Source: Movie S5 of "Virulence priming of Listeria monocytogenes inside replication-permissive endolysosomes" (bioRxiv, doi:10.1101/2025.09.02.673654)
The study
The authors infect human epithelial cell lines with the bacterium Listeria monocytogenes and study where the bacteria live inside the cells: free in the cytosol, or within membrane compartments called eSLAPs, which the group had earlier described in two colon cancer lines.

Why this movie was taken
It is part of a survey of other cell lines. Here live SK-BR-3 breast adenocarcinoma cells are infected with wild-type Listeria making mCherry (orange; multiplicity of infection 5 according to the matching figure legend). Actin is magenta (a far-red live dye, probably SPY650-FastAct). No vacuole membrane or nucleus is labelled, so a compartment can only be inferred from how bacteria are arranged. Gentamicin is in the medium. Single panel, spinning disk, maximum projection of a z-stack. The printed clock is time after infection, 02h20m to 07h14m, 43 frames, so about 7 min apart. Scale bar 10 µm.

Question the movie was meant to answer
What happens to the bacteria in this cell line over time, in number, position and grouping, and how does the actin signal relate to them?

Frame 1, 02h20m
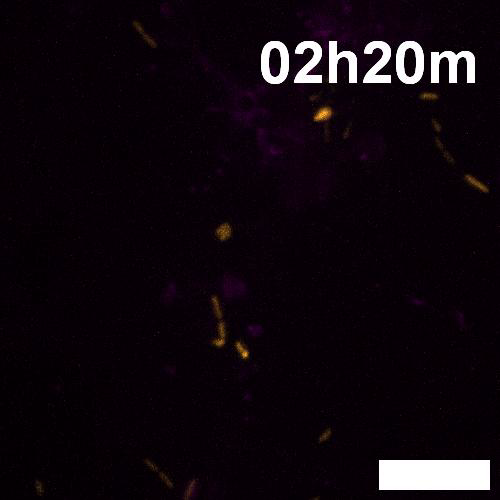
The system is an SK-BR-3 breast cancer cell layer in the early hours of infection by *Listeria monocytogenes*. From other work, *Listeria* enters epithelial cells through the invasins InlA and InlB, then usually breaks its vacuole with listeriolysin O and phospholipases. In the cytosol it divides, and ActA on its surface recruits host Arp2/3 to build actin clouds and later comet tails that drive spread. Bacteria that stay enclosed can instead multiply inside a membrane, as in eSLAPs, which in LoVo cells grow as fast as cytosolic bacteria, doubling in about 100 min (PMC7580998). They would be expected to form a confined, growing, actin-free group. Gentamicin kills bacteria outside cells, so later growth should mostly report intracellular life.

At 02h20m the infection is sparse. About fifteen mCherry-positive bacteria lie scattered, mostly as single rods about 2 µm long or short end-to-end files that suggest recent division. Two compact bodies, one much brighter, could be rods seen end-on, tightly packed pairs or bacteria already confined; without a membrane marker I cannot tell. Host actin is faint and patchy, so cell borders are hard to trace. Almost no bacterium carries an actin coat, and none has a clear tail; one rod at the lower edge overlaps actin signal. A bare surface does not show that a rod is vacuolar: in LoVo cells half the bacteria leave the entry vacuole within 13 min and only about 12% stay over an hour (PMC7580998), so many here are probably cytosolic without detectable actin, with others vacuolar or outside.

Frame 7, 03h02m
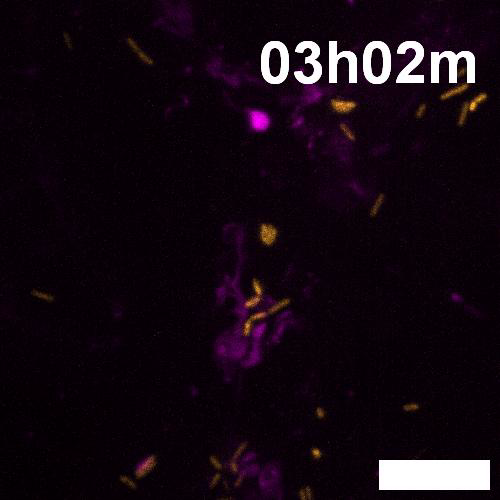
The central packet of *Listeria* is growing while staying together, the behaviour expected of bacteria replicating inside a vacuole such as an eSLAP. It resolves from 02h27m into at least two short rods side by side, and its projected area rises from about 1.6 to 2.7 µm² without an actin coat. Part of that rise may be rods turning or coming into focus, since mCherry signal steps up across the field at 02h48m, and daughters adhering after division would look similar. It shifted about 4 µm, mostly early and alongside the neighbouring file, so the host cell probably carried both. The brighter upper body lengthens into a spindle up to about 3 µm long, probably rods packed side by side, and also stays actin-free and together.

Bacterial signals rise from about fifteen to about twenty-five, through growth and probably also arrivals from outside the field or focal volume; most additions are separate rods or loose groups.

Host actin has strengthened into folds around the central file, perhaps by ruffling, although dye loading could contribute. One lower rod has carried overlapping actin since about 02h48m, consistent with ActA activity in the cytosol, but has no clear tail. The compact actin body that brightened from 02h41m contains no visible bacterium; its identity is uncertain.

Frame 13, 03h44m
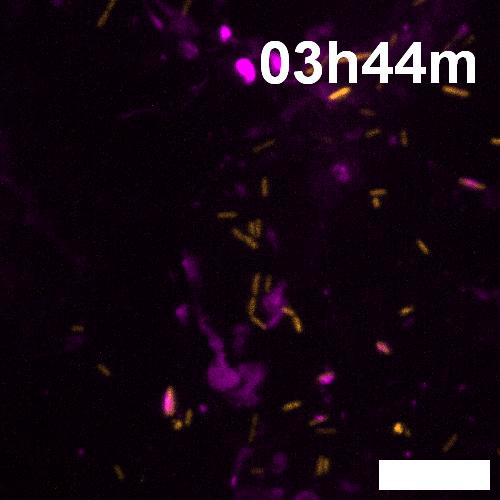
The central packet of bacteria has come apart, as would be expected if a confining vacuole burst after growth inside it. Until 03h30m it stayed compact and actin-free, rounding to about 2.1 µm across with a dimmer centre, as if rods were pressed against a boundary; its projected area was by then about twice that at 02h20m. At 03h37m it loosened into about five rods, one projecting outward, and by 03h44m several separate rods lie there, spread over a few micrometres. Growth, rounding and release within about 7 to 14 min favour membrane confinement over simple adhesion of daughters, though a loosening clump remains possible. In LoVo cells eSLAPs end this way, with bacteria dispersing into the cytosol when the membrane breaks (PMC7580998). Listeriolysin O and phospholipases are the likely agents if a membrane broke. The freed rods have no actin coat yet.

Elsewhere the bacteria increase to roughly forty, mostly dispersed. About four or five now overlap actin, against one before, consistent with more cytosolic bacteria using ActA, although one or two such overlaps are expected by chance. The lower coated rod has brightened and shifted about 6 µm without a clear tail, so propulsion and carriage by the host cannot be separated. The brightest actin bodies, now several, still contain no visible bacteria.

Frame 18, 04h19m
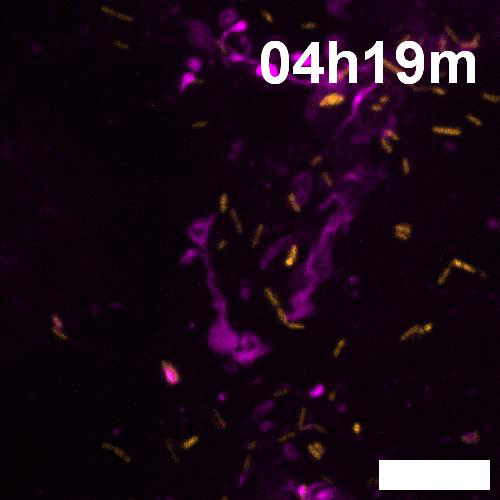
Two small groups of *Listeria* stay together, but unlike the central packet they do not clearly grow. On the right, two touching rods become a V, then a cluster of at least three by 03h58m, and pack into a rounded, actin-free body about 1.5 µm across while drifting roughly 4 µm together. Going from two visible rods to three or more within about 15 min is too fast for division, so a neighbour joined or hidden rods turned into view, and its area then holds near 1.6-1.8 µm². eSLAPs in LoVo cells derive from entry vacuoles (PMC7580998), which a group assembling from loose rods would not fit, although its earlier history is unclear. A side-by-side group near the lower edge stays compact in the same way.

The central packet's rods have dispersed over several micrometres, still uncoated, as expected after release, although ActA-driven actin assembly is not yet evident on them. A brighter bent pair that had lain against actin beside the file leaves it and by 04h12m is bare.

Bacteria now number roughly fifty, mostly dispersed, while actin-positive ones remain only about four or five. The lower coated unit drifts and swings by 3-4 µm with actin covering it rather than trailing, so sustained propulsion is not evident. The host builds an actin ribbon over 10 µm long beside the central file, probably a cell-edge fold; no bacterium leads it, so it is not a comet tail.

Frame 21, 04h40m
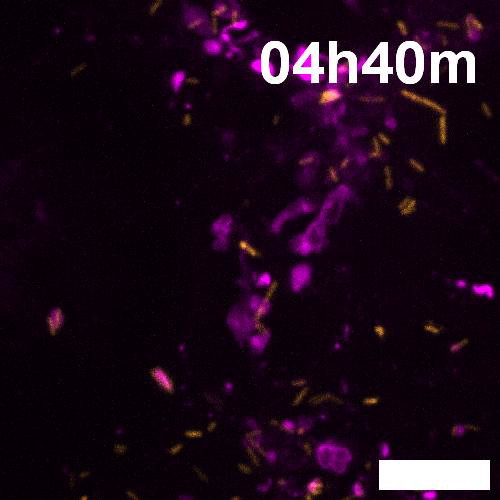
The host cells are rebuilding their actin while a few *Listeria* gain actin overlap, still without propulsion. The long actin ribbon beside the central file breaks into separate rounded bodies, and the strand on the file's other side thins away. This fits a folding, retracting cell edge and further argues against a comet tail. The file itself swings 2-3 µm onto the fragments, so its new overlap may be only superposition.

At the left, an actin-positive short rod and a bare rod that formed a V at 04h19m come to lie together as one unit with actin along most of it, as expected if ActA on at least one rod is recruiting Arp2/3. The brighter coated unit below turns in place without a tail. About ten bacterial objects now overlap actin, but about half that number would do so by chance amid so much host actin.

The right-hand packet stays compact, actin-free and about 1.5-1.7 µm wide, with rods visible side by side and no clear growth. The lower group cannot be followed: an actin ring briefly encloses bacterial signal nearby, but their link is unclear. The bright upper bundle keeps its shape and place and now lies partly against actin.

The released central rods thin out locally, probably by dispersal or leaving the focal volume; the bright uncoated pair that remains there came from beside the file, not from the packet. Total bacterial number stays near fifty, with no clear net growth.

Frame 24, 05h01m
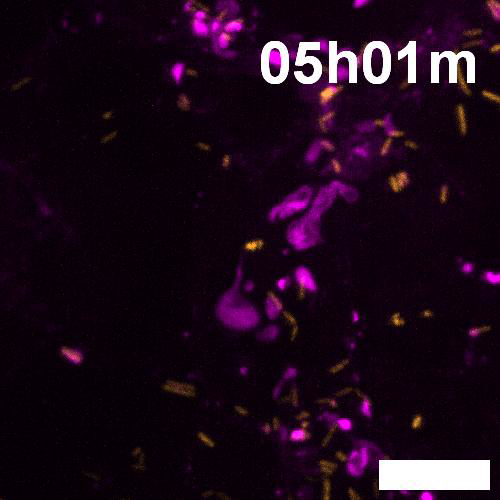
One *Listeria* unit loses its actin coat rather than turning it into a tail. The brightest coated unit weakens to about two thirds of its peak actin by 04h54m, then is nearly actin-free by 05h01m, when two parallel rods are plain. Its bacterial signal barely changes and it was already about twice a single rod's width, so an actin coat around a pair has probably disassembled within about 7 min; division diluting ActA would be slower. Since a coat implies contact with the cytosol, this pair has probably already been outside an entry vacuole. The left coated unit shifts about 3 µm with actin biased to its leading end, so the coat is not a tail. A rod on the right carries actin at its trailing pole, but moves only about 2 µm; nearby actin bodies drift similarly.

The right-hand packet, separate from a neighbouring rod at 04h47m and 04h54m, now spans nearly 2 µm with slight actin overlap on one side. It has shifted onto the spot of that neighbour, so growth, joining and superposition cannot be separated.

Host actin retracts into a tethered teardrop without visible bacteria. Part of the central file slides off actin, supporting superposition there. Bacteria remain near fifty to sixty, with more scattered at upper left.

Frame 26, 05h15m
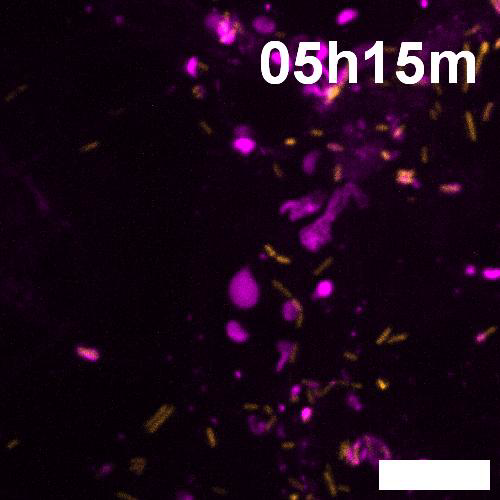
Some *Listeria* are gaining actin, and the right-hand packet is lying beside an actin-coated neighbour rather than dividing into parts. By 05h08m the two are resolved: a rod now strongly actin-positive and, next to it, an intact actin-free body of parallel rods. The rod probably corresponds to the separate neighbour seen until 04h54m. By 05h15m they overlap again in a body just under 2 µm wide that appears strongly actin-positive. One cytosolic rod with ActA recruiting actin, projected over an uncoated packet, explains this, so the packet's own confinement is neither shown nor excluded. A nearby rod also becomes actin-positive along its length, still without a tail.

Two compact bodies lower on the right become rods lying in a V, so compactness alone can come from rod orientation and does not show a vacuole. The bright central pair opens into two rods end to end, as after division. The pair that lost its coat turns and shifts about 3 µm together, still actin-free.

The rod with polar actin on the right barely moves, arguing against propulsion. The host's actin teardrop shortens its visible tether to a point and rounds up. Bacteria remain near sixty.

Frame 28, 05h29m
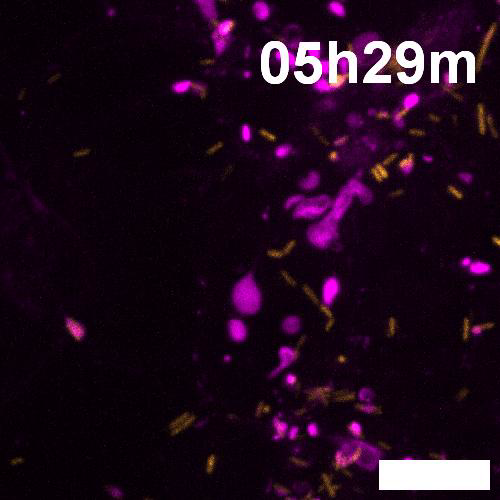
The right-hand *Listeria* packet and its actin-coated neighbour part again, which shows two units with different actin states and leaves the packet intact. The actin-free parallel body lies about 2 µm clear of the coated rod by 05h22m and stays apart, still compact. The coated rod is probably cytosolic, while the packet's state is open. By contrast, the V-shaped pair lower down splits, as free or loosely adhering rods would.

The nearby rod I called actin-positive along its length is bare by 05h22m, with an actin body close by, so that overlap was probably superposition, although coat loss is possible. Similarly, the central file slides off a rounded actin body.

The left coated unit moves about 2 µm by 05h22m with actin at its leading end and a bare rod end trailing, then nearly stops, so ActA-driven propulsion is still not evident. The bare lower-left pair shifts about 2 µm while remaining parallel.

Host actin folds thicken with no bacterium at their tips, and the teardrop keeps a pointed tip. Bacteria remain near sixty, showing no clear burst of growth.

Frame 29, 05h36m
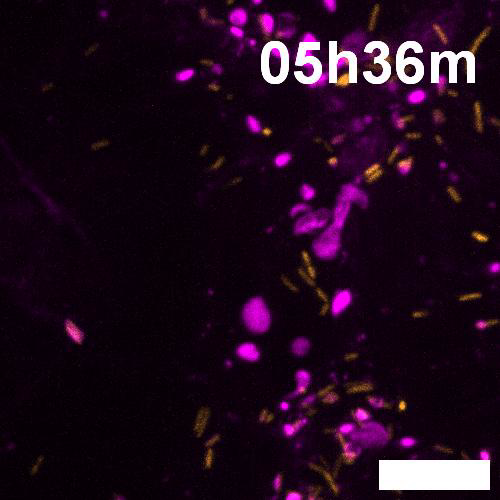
Host actin and the central *Listeria* are moving independently, so the actin there is probably not driving the bacteria. The teardrop, now rounded, and three actin bodies beneath it shift together by about 2 µm, as if one host cell carried them. The lower part of the central file moves about 1.5 µm the opposite way, still uncoated. The bright central pair swings about 2.5 µm to lie beside this file, so nearby bacteria can regroup without multiplying in place.

Lower down, a star-shaped cluster loosens into separate rods, at least one overlapping actin, which fits loosely grouped cytosolic bacteria better than a sealed packet. A small round body nearby is replaced by a short rod, probably one bacterium tipping over. The parallel groups at lower left and on the right shift or turn as units, still actin-free. Adhesion or a tight vacuole could explain the right-hand one; the lower-left pair carried actin until 04h54m, so for it adhesion is likelier unless a membrane has recaptured it.

The left coated bacterium barely moves, and no tails appear. Bacteria number about sixty to sixty-five, with no clear growth burst.

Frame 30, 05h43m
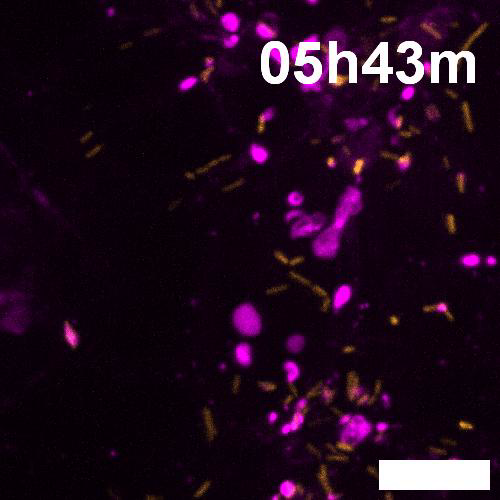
The *Listeria* keep reorienting without actin propulsion, and the central rods behave as loose neighbours. The rods that had gathered at the top of the file splay into an open V, and an adjacent rod turns by roughly a right angle, all still uncoated. That grouping was therefore brief.

The parallel pair on the right shifts about 1.5 µm and becomes a narrower, brighter body, probably by rolling or tilting until one rod overlies the other rather than by losing a member. It stays actin-free, so adhesion or tight confinement both remain possible. A compact body at upper centre becomes a rod with actin at one pole, but without an elongated tail.

Bacteria and actin bodies on the far right appear to shift inward together by 2-3 µm, suggesting carriage by the host, although identities are uncertain. Host actin folds its hooked end into a thick lobe; a nearby body now shows a bacterium-free hollow centre, perhaps a ruffle or macropinosome-like vesicle. The left coated bacterium barely moves, and numbers stay near sixty to sixty-five.

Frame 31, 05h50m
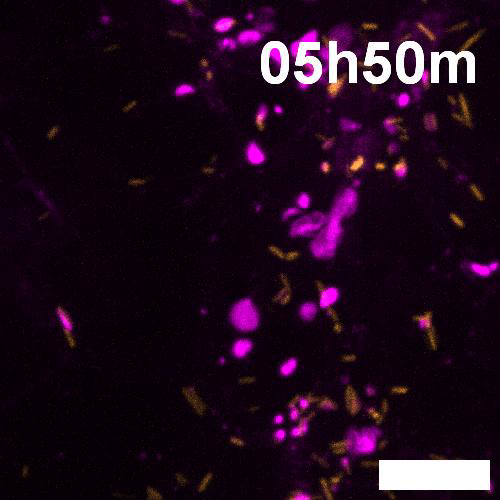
Actin now covers only part of the left *Listeria* unit, which probably reflects its make-up: two rods, one coated and one largely bare, as in the V seen at 04h19m, now opened end to end. Actin extends about 1.3 µm further at the upper end, while a bare segment remains at the lower end, as it did briefly at 05h22m. The unit is now nearly 4 µm long, against about 2.5 µm before. The bare end has barely advanced, so this is not clearly a tail pushing a bacterium.

On the right, two or three rods pivot around one actin focus as the group shifts about 2 µm. Moving together favours real association over superposition; a rod here has carried actin at one pole since about 04h40m. The right-hand packet stays narrow, bright and in place.

The central file breaks into separate rods, some beneath a drifting actin body, as expected of loosely attached neighbours. The bare lower-left pair moves about 2.5 µm and stays together; its former coat makes adhesion likelier than an entry vacuole.

At upper left, the uncoated rods are so rearranged that they cannot be matched; some may be loose outside cells. The hollow actin body has become solid, so any vesicle was brief. Bacteria remain near sixty to sixty-five.

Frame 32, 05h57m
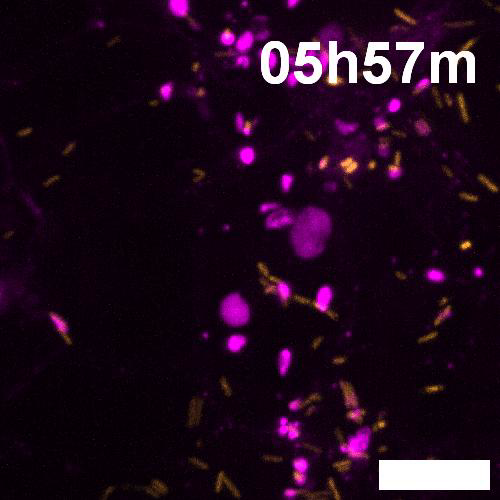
The host cell's folded actin lobe resolves into a smooth, evenly labelled body about 3.5 by 4.5 µm. The fold has probably swollen or retracted into a bleb-like protrusion. No bacterium lies in it, so this looks like host edge remodelling, not ActA-driven assembly.

Just above, the bright right-hand *Listeria* packet, followed from its earlier place, broadens from just over 1 µm to about 1.6 µm and shows several lobes, like short rods packed side by side, without an actin coat. It had a similar width before narrowing at 05h43m, so a flat group turning from edge-on to face-on explains this better than growth. That it turns as one body fits adhesion or a tight vacuole.

On the right, the group that pivoted around one actin focus separates into an actin-overlapped rod and bare rods, so the grouping was brief although one rod keeps its actin. Central rods regroup into a loose chain as actin bodies come to overlap it, perhaps only by superposition.

The left unit moves less than 1 µm and its bare segment shortens, again without a tail. The lower-left pair turns together, still uncoated. Numbers stay near sixty to sixty-five.

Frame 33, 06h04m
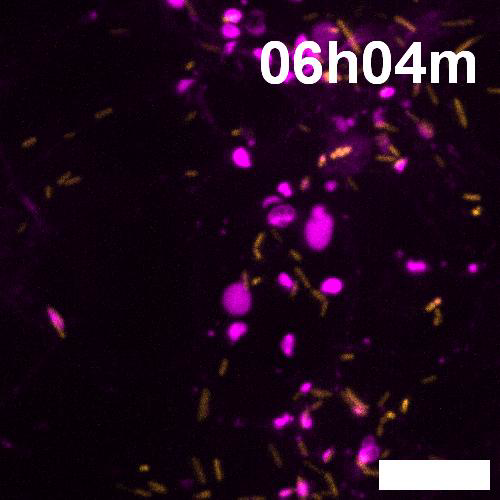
The *Listeria* are still rearranging as loose rods, while the compact upper-centre packet turns again rather than scattering. Its side-by-side lobes give way to an elongated unit about 2.2 µm long and 1 µm wide, still nearly twice the width and far brighter than a typical single rod, so several rods probably lie over one another. Slight actin overlap appears as it moves across a diffuse actin haze, so this may be superposition. It has not enlarged since about 05h36m, which fits adhering or confined bacteria that are not visibly growing.

The central rods spread into a longer bent chain, and the actin body that lay across its lower end now sits beside it, supporting superposition there. On the right, the actin-overlapped rod is left with signal mainly at one pole, from coat loss or actin sliding away. A broad bundle lower down keeps actin at one end but moves less than 1 µm, toward that end, so this is not a propelling tail. The left unit and the lower-left pair barely shift.

The host's smooth actin body narrows to about 2.5 by 4 µm, brightens and gains a small bud, as expected if a bleb-like protrusion is contracting. Bacteria remain near sixty to sixty-five.

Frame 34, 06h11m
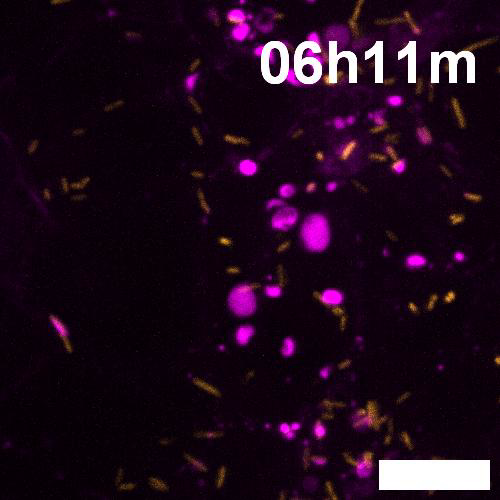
Several *Listeria* groups are coming apart, which again fits loosely associated rods better than sealed compartments. On the right, a close V-shaped group becomes three separate, uncoated bright units spread over about 4 µm, and the polar actin carried there for over an hour is gone. The broad bundle lower down, previously capped by actin, becomes a splayed cluster of differently oriented rods beside a diffuse actin patch; it may have loosened, neighbours may have joined, or both. The upper-centre packet is the exception: it turns and looks slim, about 0.9 µm wide, but stays much brighter and wider than most single rods, so it is probably a stack seen edge-on.

The left unit lengthens again to nearly 4 µm. Its bare lower end advances about 1.5 µm with actin behind it, the most tail-like arrangement so far. However, actin-based motility elsewhere runs near 0.1 µm/s, or several micrometres per minute (PMC2699634), so an unevenly coated pair opening end to end remains likelier.

More rods line up left of centre, perhaps along a cell edge, raising the count to roughly seventy, through division or arrival. The host's smooth actin body loses its bud and rounds, consistent with continued retraction.

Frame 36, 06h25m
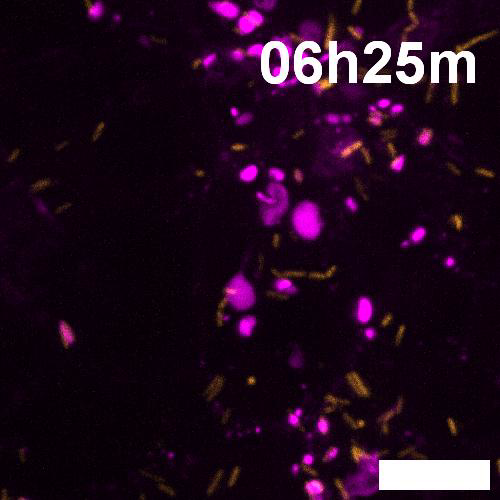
The left *Listeria* unit draws back instead of advancing, so the tail-like arrangement I noted last time was transient and does not support propulsion. Its bare lower segment is already shortened by 06h18m, and the unit is now about 2.5 µm long, with actin over most of it. A second rod tilting or folding alongside its partner is probable.

In the centre, uncoated rods straighten into an end-to-end chain nearly 6 µm long, as expected of daughters still attached, or rods aligned by host structure. The actin body they overlapped moves about 3 µm the other way, confirming superposition.

The upper-centre packet shows two lobes again at 06h18m and is slim by 06h25m, when another rod touches it, so it keeps turning as one body within about 2 µm. The splayed lower-right cluster gathers into a broad, actin-free bundle with scattered neighbours. Its diffuse actin disappears by 06h18m, so that association was also brief. Tight confinement or adhesion remains possible for both.

The rod line left of centre has dispersed, and numbers stay near seventy. Host remodelling continues: a folded actin body uncurls into a hook, and the rounded teardrop is pointed again, with a faint strand at its tip.

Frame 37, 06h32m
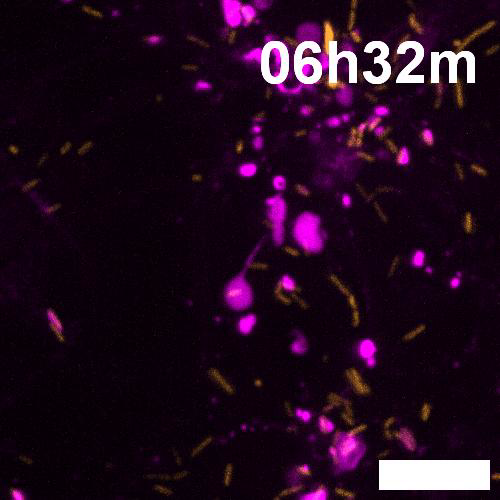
The host's actin teardrop is still joined to the cell by a tether, now a distinct strand about 4 µm long running toward the folded actin body, which has straightened into a column. This looks like a retracting edge leaving a fibre, with no bacterium at its tip. A rod-shaped mCherry signal now overlaps the teardrop, so a bacterium may lie within it, although superposition is possible.

The central *Listeria* chain probably swings through a steep angle and moves about 4 µm as a bent unit, as attached daughters would. Other uncoated rods curl around the nearby actin body. At upper centre the slim packet gives way to a broader group of rods partly overlapped by actin, probably the same packet face-on with a neighbour against it. The lower-left pair turns by roughly a right angle without separating, and the lower-right bundle stays put. Both remain actin-free; adhesion or tight confinement stays open for the bundle, while the pair's former coat favours adhesion.

The left unit lengthens to about 3 µm and shifts about 1 µm with actin at its leading end, again against propulsion. A broad actin-positive unit appears lower right, without a tail. Bacteria remain near seventy.

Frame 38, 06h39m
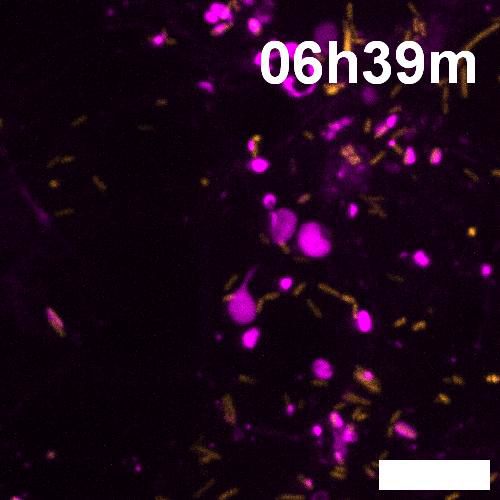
The host's actin folds are rounding up. The column becomes a smooth body about 2.5 by 3 µm, probably a retracting or bleb-like protrusion, and the teardrop's visible tether shortens to about 2 µm and no longer reaches it. The bacterial signal has left the teardrop's centre and rods lie along its sides, so the possible internal bacterium I noted last time was probably superposition. Near the lower edge, a broad actin body gives way to several smaller ones.

The central *Listeria* chain stays joined but kinks sharply between rods, as linked daughters could. An actin body now touches its bent end, apparently after drifting there. The rods curled around the other actin body have spread out, still uncoated. To the right, one 2 µm rod is replaced by two short units, which fits division, though a neighbour could have joined.

The lower-left pair moves about 2.5 µm together. The lower-right bundle gains a small actin spot, possibly superposed, while the broad actin-positive unit beyond it brightens without a tail. The left unit barely moves, and numbers stay near seventy.

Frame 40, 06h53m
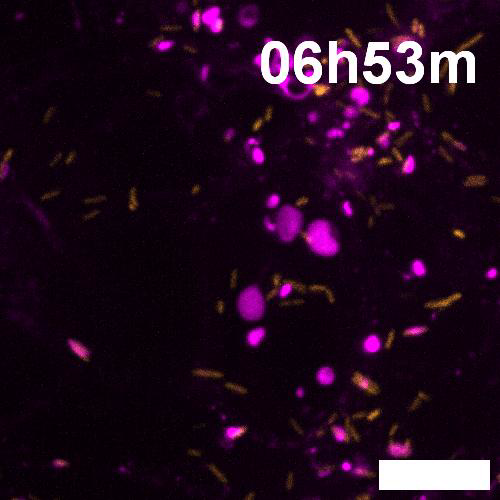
The left *Listeria* unit now makes its clearest directed move, about 3.5 µm roughly along its own axis. At 06h46m its bare end leads with actin behind, lengthening it to about 3.5 µm; by 06h53m it is about 2.7 µm long and actin-covered. Weak ActA-driven propulsion deserves more weight than I gave it, but roughly 0.25 µm/min is slow and no lasting tail forms, so carriage or a folding pair remains possible.

The central chain moves away as the actin body it touched drifts in another direction, so that contact was incidental. By contrast, the lower-right bundle keeps its actin spot, weakening my superposition reading. To its upper right, a 2 µm actin-positive rod appears, either newly coated or arrived. The lower-left pair is replaced by a slim, rod-like unit of the same length about 4 µm away, still nearly bare; this is probably the pair rolled so that one rod hides the other, although separation cannot be excluded.

The teardrop's tether fades from view by 06h53m, leaving an oval body; the strand may have thinned or tilted rather than broken. Bacteria remain near seventy to seventy-five.

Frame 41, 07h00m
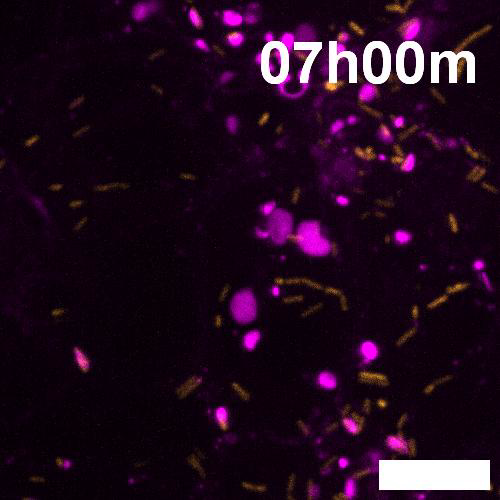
*Listeria* keep dividing or linking end to end, and several actin contacts prove brief. On the right, a 3.5 µm rod is replaced by two units of about 2 µm separated by a small gap, as expected when daughters finish dividing. In the centre, uncoated rods form a bent chain about 7 µm long, probably attached daughters plus neighbours that lined up.

The lower-right bundle now lies actin-free as parallel rods about 2.7 µm long, having lost the spot I thought might be associated; superposition or brief contact is again likelier. The actin-positive rod near it is gone and bare rods lie there, so coat loss or replacement is possible. A small lower-left unit likewise separates into a bare rod and an actin spot.

The left unit shifts only about 1 µm while turning, so its directed run did not continue, which weakens propulsion. Below the centre, the slim unit opens again into two parallel rods about 2.5 µm long and 1 µm wide, as expected if the lower-left pair had only rolled edge-on; it would then have held together for about two hours. The paired large actin bodies drift together, probably with their host. Bacteria remain near seventy-five.

